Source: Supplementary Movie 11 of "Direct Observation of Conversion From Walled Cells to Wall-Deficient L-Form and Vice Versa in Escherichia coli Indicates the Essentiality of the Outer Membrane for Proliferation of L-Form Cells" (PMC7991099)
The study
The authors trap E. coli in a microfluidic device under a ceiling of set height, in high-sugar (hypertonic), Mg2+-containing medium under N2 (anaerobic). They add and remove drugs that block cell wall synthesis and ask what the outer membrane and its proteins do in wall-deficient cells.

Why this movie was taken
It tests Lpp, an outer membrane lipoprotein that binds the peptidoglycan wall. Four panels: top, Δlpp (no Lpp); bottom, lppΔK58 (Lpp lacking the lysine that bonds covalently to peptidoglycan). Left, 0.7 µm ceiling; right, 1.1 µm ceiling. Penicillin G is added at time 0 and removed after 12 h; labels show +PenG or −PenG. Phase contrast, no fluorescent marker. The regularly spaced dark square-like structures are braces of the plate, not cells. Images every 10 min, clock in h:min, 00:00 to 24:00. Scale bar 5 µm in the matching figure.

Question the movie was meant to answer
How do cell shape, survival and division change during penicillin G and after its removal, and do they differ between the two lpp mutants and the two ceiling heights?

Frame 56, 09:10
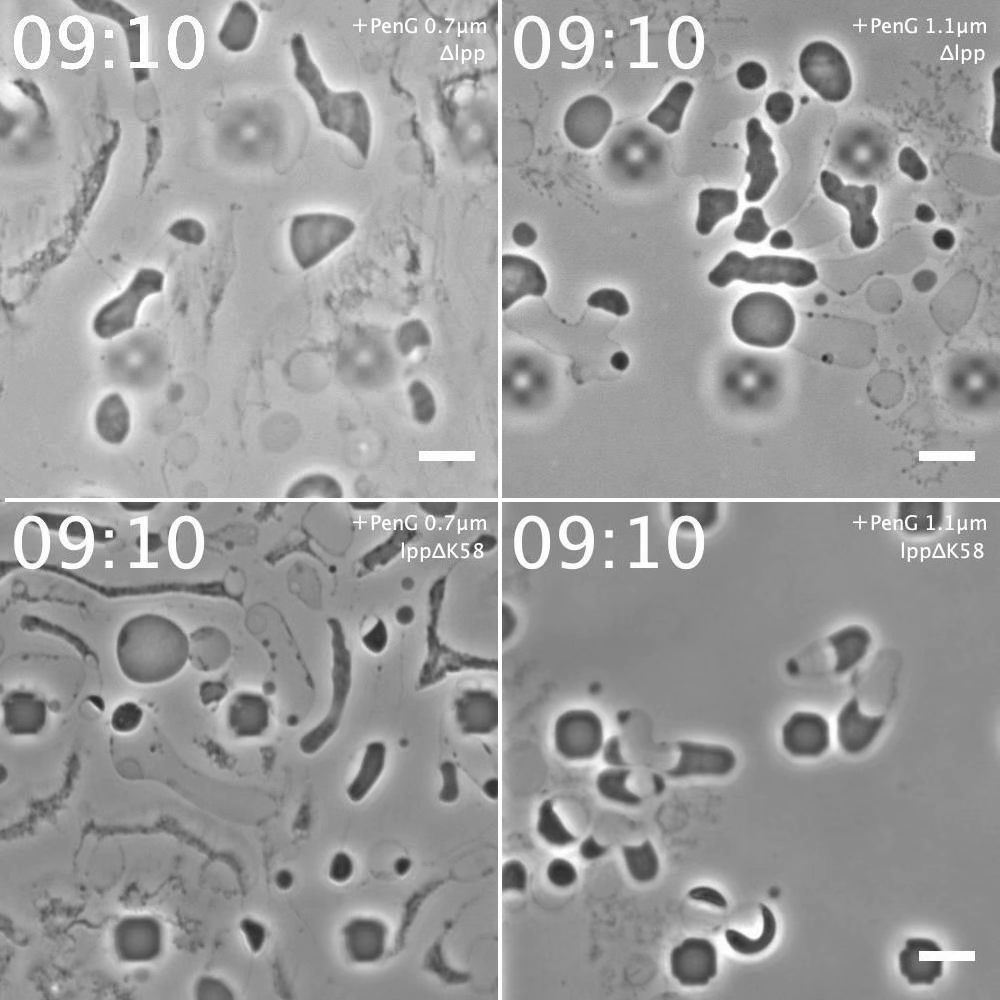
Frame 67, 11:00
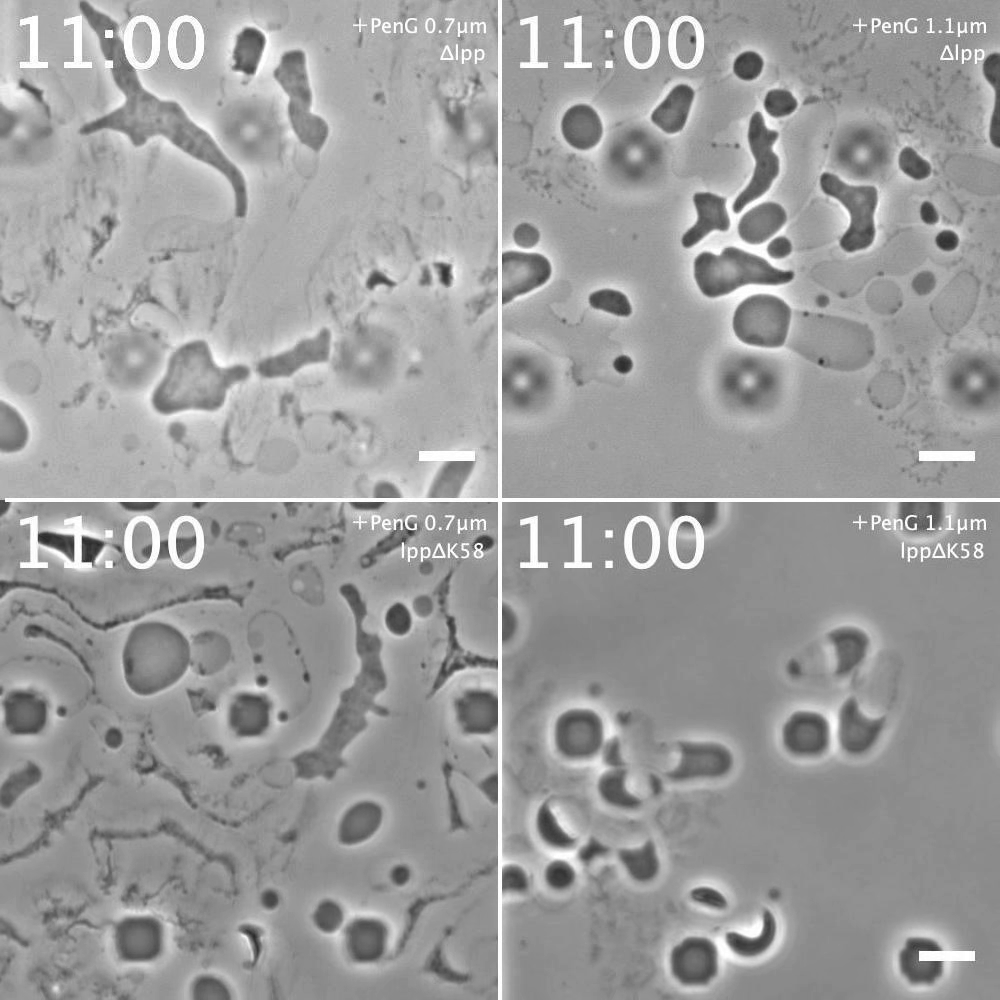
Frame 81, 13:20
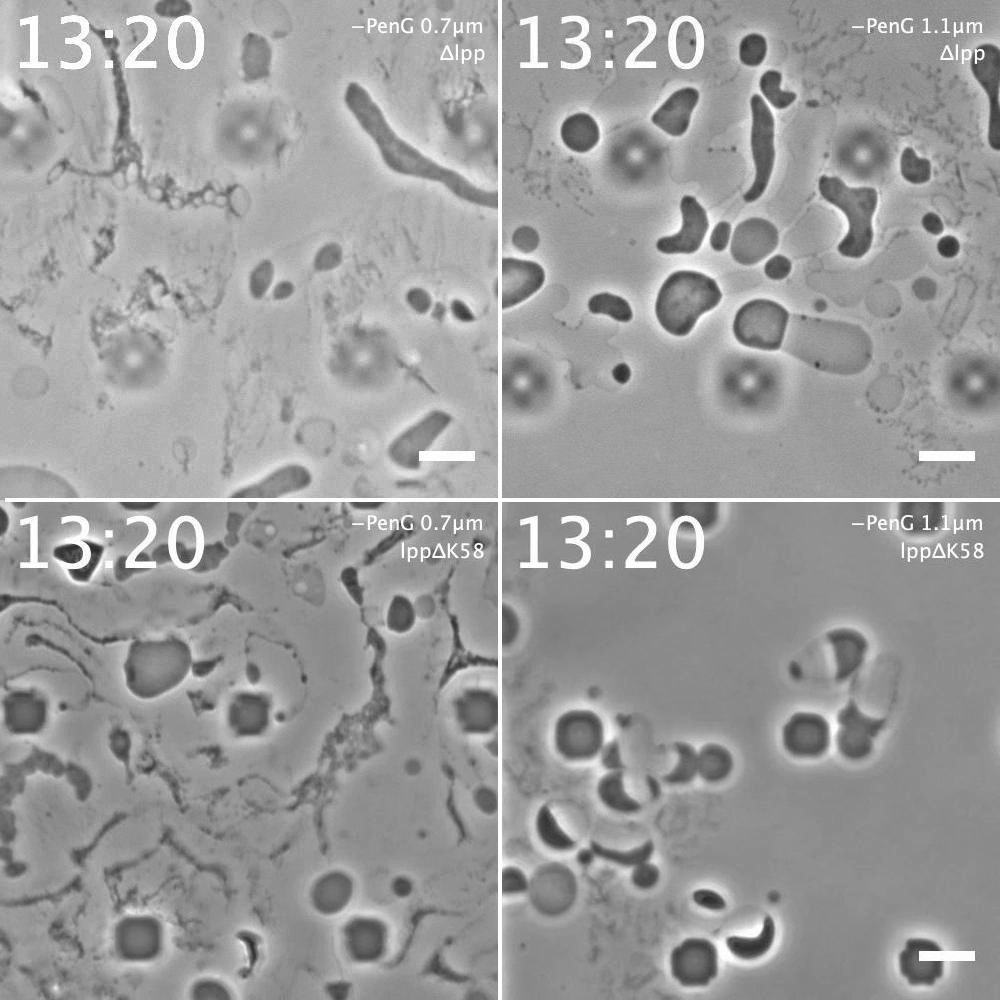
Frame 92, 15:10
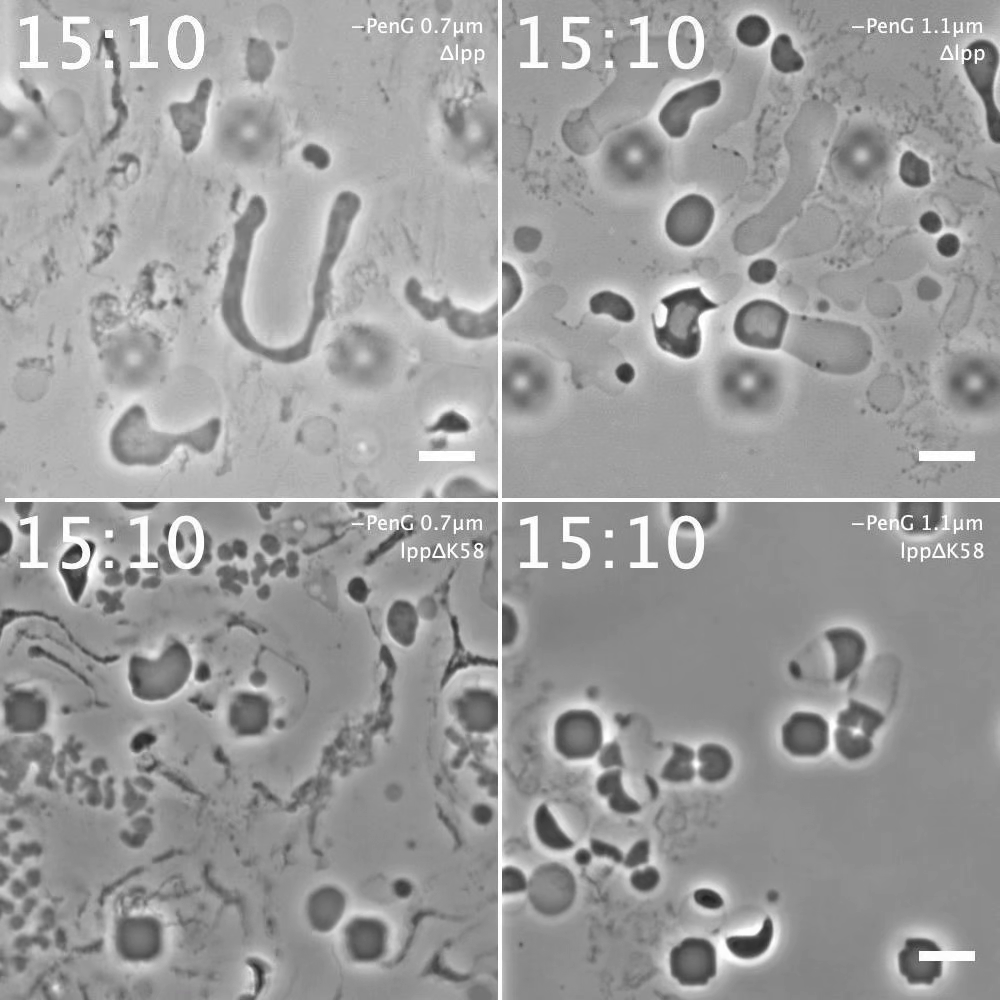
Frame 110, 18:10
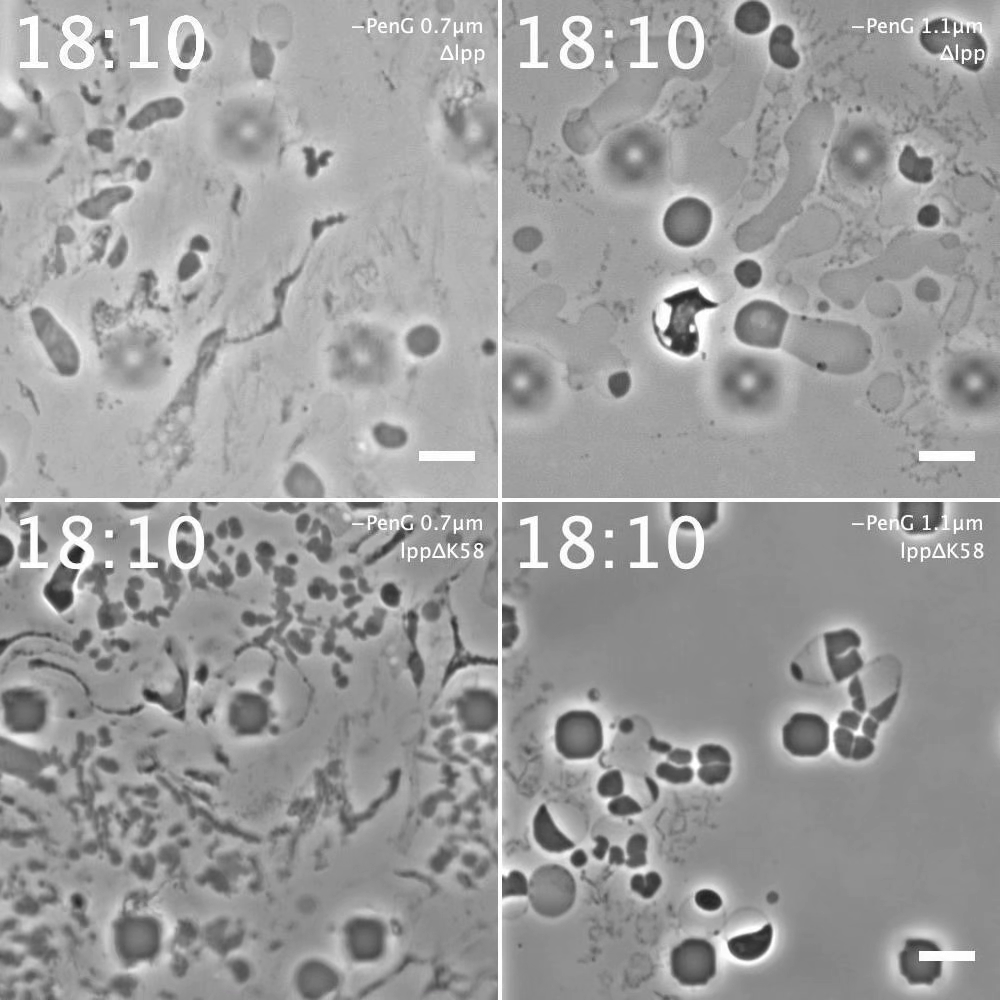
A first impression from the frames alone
Separated cytoplasms appear to fuse again inside one outer membrane, and the product grows. Seen: three masses flank one pale compartment at 13:00–13:40, draw together, and are a single larger body by 14:20 that is dumbbell-shaped by 15:00. Inference: inner membranes fused inside a shared outer membrane, so cytoplasmic partitioning need not be final division. This would make a wall-less cell a multi-compartment unit that can divide and merge again, with possible mixing of genomes. The cells drift, so mistaken identity or tight apposition is possible.

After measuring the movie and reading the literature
Split wall-less bacterial bodies merge back together
In four cases filmed after the drug was removed, pieces of the inner body of a wall-less E. coli cell that had stood visibly apart became one body again, so a visible split is not always final, although mixing of their contents was not tested.

Not tested, and not testable here: whether cytoplasm or genomes mix. There is no marker and images are 10 minutes apart.

A wall-less E. coli cell divides by pinching. The source paper reports that its inner body can pinch into pieces while the outer membrane stays whole. The question is whether this can run backwards. I accepted four events in which it appears to.

In the Δlpp cells under the 0.7 µm ceiling, one large cell sheds three small bodies between 11:40 and 12:50, linked by one faint outline. At 13:40 there are three, at 13:50 two, at 14:00 two touching along a border, at 14:10 one. The first join conserves area to within 2% at three thresholds, and the gap between the masses falls from background brightness (1.06) to 0.19. The second join is weaker: area cannot be measured, integrated darkness falls by a third, and the remaining border signal (0.26-0.32) is no lower than the faintest value for cells that merely touch (0.31-0.53). Yet the body then enlarges, forms a dumbbell and pinches again at 15:30. A dense pair nearby joins at 14:50 (516 to 541 px; border 1.16 to 0.09), but does not grow and may be dying.

Two events lie outside Δlpp. In Δpal at 1.1 µm, two almost motionless bodies, apart for at least four hours, become one of nearly the summed area (2016 to 2070 px; border 1.00 to 0.17, or 0.37 from a deeper seed). In wild type recovering from cefsulodin, sisters cut from one cell join after roughly 16 frames apart (border 1.13 to 0.15); here the area test is spoiled by a third touching cell. None of six inspected ΔompA candidates held up, and lppΔK58 candidates were not inspected.

The simplest account is fusion of inner membranes. That is inference. Reopening of an unseen thin thread, or very tight contact, is not excluded; the first would still mean that a visible split was not final. A shared outline, presumably the outer membrane, is seen in two events, plausible in a third and unclear in Δpal. Only one product clearly enlarged and split again.

The text, Figures 2, 6 and 7 and the supplement describe splitting but not rejoining, and the figures skip these times. The nearest work I opened fuses Gram-positive L-forms by force. What is left as new is spontaneous rejoining of sister bodies in a Gram-negative cell, seen four times. Bleaching one half of a dyed pair at one-minute intervals would settle it.

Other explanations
(1) Tight contact or overlap below resolution, about 0.15 (about 0.25 for the main second step). For: a touching pair in cefsulodin shows a border of only 0.31-0.53 and shares one mask without being accepted as fused; the main second step (0.26-0.32) is close to that. Against: 0.09-0.19 in the other steps (Δpal near seed 0.17), filled notches, and no loss of projected area beyond 2% where clean; but a filled gap can add pixels and hide a small overlap. (2) Never fully separated, an unseen thin thread reopening, about 0.15 for any one event. For: phase contrast cannot exclude it, and the bodies come from pinching. Against: gaps as bright as background for 1 to about 2.2 h (main), at least 4 h (Δpal, frames 62-86) and about 16 frames (cefsulodin). This would still be a reversed visible split. (3) Mistaken identity, or growth of one with loss of others, under 0.05: positions continuous, first-step areas sum, no debris. (4) Drift, focus or display artefact, under 0.03. (5) Coalescence of dying cytoplasm: plausible for the dense pair (no growth), not for the main body, which enlarged and split again.

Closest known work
Nearest opened: PMC9430406 (passages), Kitasatospora L-forms fused by centrifugation or PEG, up to about 1.5 in 100,000 cells, giving viable heterokaryons. Same: wall-less bacteria fuse and the product grows. Differs: Gram-positive, induced, between two marked strains, with fluorescence proof. Source PMC7991099 (opened): the same cells split inside an intact outer membrane; rejoining not reported. PMC6463199 (opened, passages): E. coli giant protoplast regeneration; its reference list has a paper visualising E. coli protoplast fusion (Dai 2005, not opened). Titles/abstracts only: PMC5123018, PMC3368840 (Listeria L-form vesicles), PMC7760116 (protoplast fusion), PMC5052740. What is left as new: spontaneous rejoining, after visible separation, of sister bodies in Gram-negative cells, seen 4 times.

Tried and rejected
An automatic search over 12 panels (the two fosfomycin panels not scanned) gave many equal-area pairs. I inspected 36 by eye and accepted 3; the rest were touching cells, braces, labels, debris or lysis. It missed the main event (two joins in quick succession), so it gives no rate, and its time-reversed counts are not a fission rate. The 73 and 12 lppΔK58 hits and most Δpal 0.7 µm hits were not inspected, so absence there is not shown. PenG wild type 1.1 µm gave 2 raw hits, neither passing the filter. A possible second Δpal join (notch at frames 62-70, gone at 74) was left uncounted. My first reading of the cefsulodin areas (1535 to 1536 px) as a clean two-body sum was wrong, since a third touching body is in the mask. An area script and the first multi-movie scan failed.

